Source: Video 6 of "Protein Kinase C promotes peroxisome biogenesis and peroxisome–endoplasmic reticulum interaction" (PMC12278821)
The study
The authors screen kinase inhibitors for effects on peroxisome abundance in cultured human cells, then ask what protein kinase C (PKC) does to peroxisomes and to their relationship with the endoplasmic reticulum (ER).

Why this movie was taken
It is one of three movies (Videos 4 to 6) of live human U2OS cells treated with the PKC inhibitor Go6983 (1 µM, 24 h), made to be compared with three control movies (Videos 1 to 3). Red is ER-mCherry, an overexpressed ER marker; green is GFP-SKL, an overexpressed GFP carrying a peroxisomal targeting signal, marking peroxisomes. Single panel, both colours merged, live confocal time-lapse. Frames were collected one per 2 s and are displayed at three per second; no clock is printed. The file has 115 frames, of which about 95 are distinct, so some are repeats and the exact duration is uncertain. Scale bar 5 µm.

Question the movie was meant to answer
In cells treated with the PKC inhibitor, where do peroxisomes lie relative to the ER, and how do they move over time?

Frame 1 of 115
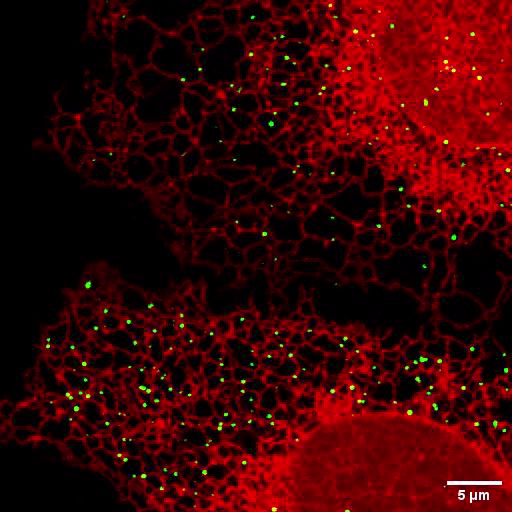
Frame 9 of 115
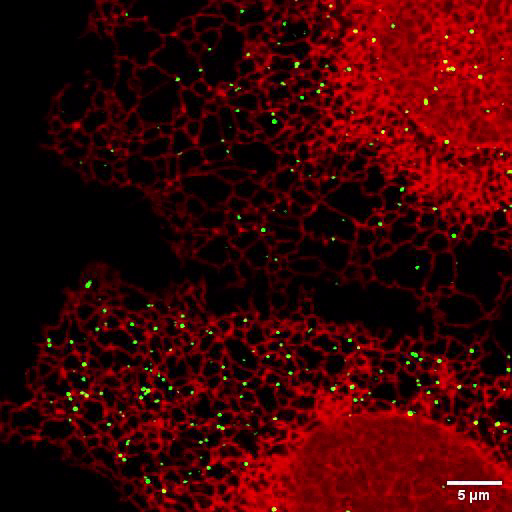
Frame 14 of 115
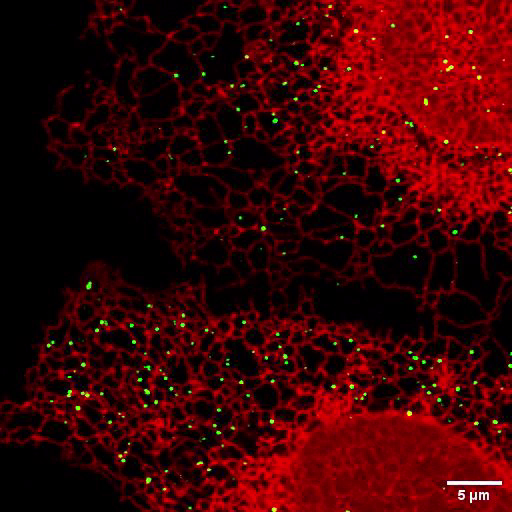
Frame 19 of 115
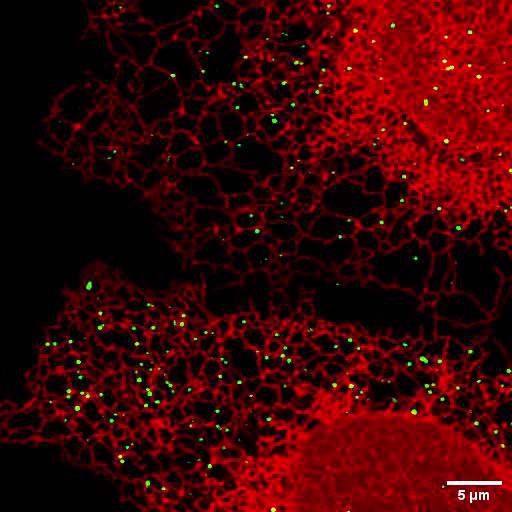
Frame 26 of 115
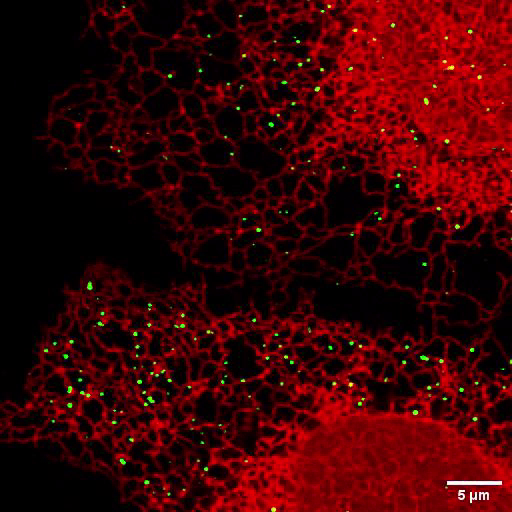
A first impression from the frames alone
One peripheral peroxisome holds position for the whole movie while the ER mesh around it is rebuilt. By eye on the contact sheets this bright peroxisome stays within roughly 1 µm of its starting place from frame 1 to 114, although tubules and junctions beside it change at every image and other peroxisomes nearby cross whole meshes. The notes caught it only step by step as 'hardly moves'. If it were held only by the neighbouring tubule, it should be carried as the tubules move. Inference: it may sit at a fixed ER junction and perhaps stabilise it, or be anchored to something not labelled, such as the plasma membrane, an actin structure, a stable microtubule or another organelle. Under PKC inhibition, a non-ER anchor would complicate the use of low mobility as a sign of ER tethering.

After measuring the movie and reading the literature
A lingering peroxisome is not unusually still
One bright peroxisome stays within 1.6 micrometres of its starting place for about 44 seconds while the ER mesh around it is rebuilt, but 45 of the other 54 peroxisomes followed through the whole movie were stiller, and it stays close to whatever ER is there, so nothing measured calls for a separate anchor.

The first reader saw a bright peroxisome at the thin edge of the upper cell that seemed to stay put while the ER around it was rebuilt, and suggested a fixed ER junction or an unlabelled anchor. No marker for such an anchor and no tether depletion exists in this file, so cause is untested throughout.

The file holds 23 images, about 44 s. The peroxisome is one organelle, seen in 23 of 23; no equally bright neighbour comes within 1.5 um. The ER around it does change: the pattern correlates 0.71 after 2 s and 0.15 after 16 s.

It does not hold a point. It is over 1 um from its start in 8 of 23 images and reaches 1.56 um. Of 54 other peroxisomes followed throughout, 45 are stiller; in sparse ER, 10 of 14. Whole-movie tracks favour slow organelles, and shorter windows speak the other way in sparse ER: only 31 of 79 others are stiller. So it is neither exceptionally still nor exceptionally mobile. Randomly turned steps of the same size carry it as far.

It stays near the ER present at each moment: 0.136 um from a tubule, against 0.206 um for other times, and none of 22 time shifts does as well. This is common: 33 of 36 other tracked peroxisomes also lie nearer tubules than nearby points do. But its steps follow local ER flow only weakly (p = 0.09), perhaps because 2 s is long for this network, so carriage by one tubule is not shown.

A recheck changed one conclusion. My first test of junctions was unfair, because green was masked only at matched positions. With equal masking this peroxisome lies closer to junctions than points equally near a tubule do (0.274 against 0.392 um, p < 0.001), weakening to p = 0.066 with the largest mask. The reader's junction idea is therefore partly supported, as a bias and not as a fixed site: only 3 of 23 images fall within 0.15 um of a junction. It is not a general rule (17 of 36 others).

In other movies, tracks as still occur in sparse ER in 3 of 8 (control v3), 3 of 12 (Go6983 v4) and 0 of 3 (control v1). The paper's Fig. 4 E-F plots the population, with many little-moving peroxisomes in both conditions. The nearest paper I opened, PMC7001505, already describes short-range movement as the majority behaviour, apparently following the ER. What remains is one organelle's junction bias. The case does not challenge the paper's population measure.

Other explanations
1. It favours ER junctions (reader's first idea; not exclusive of the above). I wrongly dismissed this at first (p = 0.09), because only the matched positions had been masked. With equal masking it lies 0.274 um from a junction against 0.376 at other times, 0 of 22 time shifts as close, and against 0.392 for nearby points equally close to a tubule (p < 0.001). With masks of 6 and 7.5 px p is 0.007 and 0.066. So a junction bias is supported. A fixed junction is not: only 3 of 23 images are within 0.15 um of one, the mesh pattern is nearly lost by 16 s, and the organelle moves 1.56 um. Junction bias is not general: 17 of 36 others lie nearer than their null, 9 of 36 with p < 0.05 on 7 images each. Whether it stabilises a junction is untested. Fixed junction or stabilisation: about 12%.
2. Non-ER anchor: about 6%. For: weak flow match. Against: steps up to 0.75 um and position tracking the ER of the moment. Not excluded without markers.
3. Attachment to the bright ER spot beside it: separation runs 2.33 to 0.47 um; steps correlate -0.22 in y, 0.24 in x. Not rigidly joined. About 1%.
4. Several peroxisomes in turn, or stillness from repeated frames: excluded by checks. About 1%.

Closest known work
Nearest: PMC7001505 (opened): about 90% of peroxisome movement is short-range, peroxisomes appear to follow ER oscillation, and microtubule or actin depolymerisation does not change median net displacement. Same: ER-associated short-range motion. Differs: mouse fibroblasts, no PKC inhibitor, no junction measurement in the passages read. Left as possibly new: only the junction bias of this one organelle; literature on that was searched once without a mammalian match in the titles and openings.
PMC7966214 (review, opened): same 10%/90% split; short-range motion independent of actin and microtubules, except an actin effect when Pex14 is lost.
PMC5294785 (opened): ACBD5 silencing raises mean speed from 70 to 100 nm/s, a population shift.
PMC8759595 (opened): GSK3beta regulates the ACBD5-VAPB tether.
PMC7659723 (not opened): yeast Inp1 tethers peroxisomes to plasma membrane. PMC2975642 (not opened): RhoA, peroxisomes and actin.

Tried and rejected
Uncleaned red distances: red under isolated green spots is about 60-70 against 15 in the ring, so they were dropped. First cleaned test masked only matched positions and was unfair; replaced by equal masking. Its ranking among 39 tracks has the same flaw and is withdrawn. First counts for v3 included the scale-bar label as two motionless spots; removed in a check. My earlier statement that a Video 1 peroxisome 'behaves alike' is withdrawn: 0 of 3 there are as still. Brightness does not predict rg (rho -0.03). A nearly motionless spot at (325,181), rg 0.08 um, has a ring of ER correlated 0.39 at 40 s, so a stable local ER explains it. First imposed-shift run gave NaN, repaired; the zoom movies failed first in a check and were redone in a check.

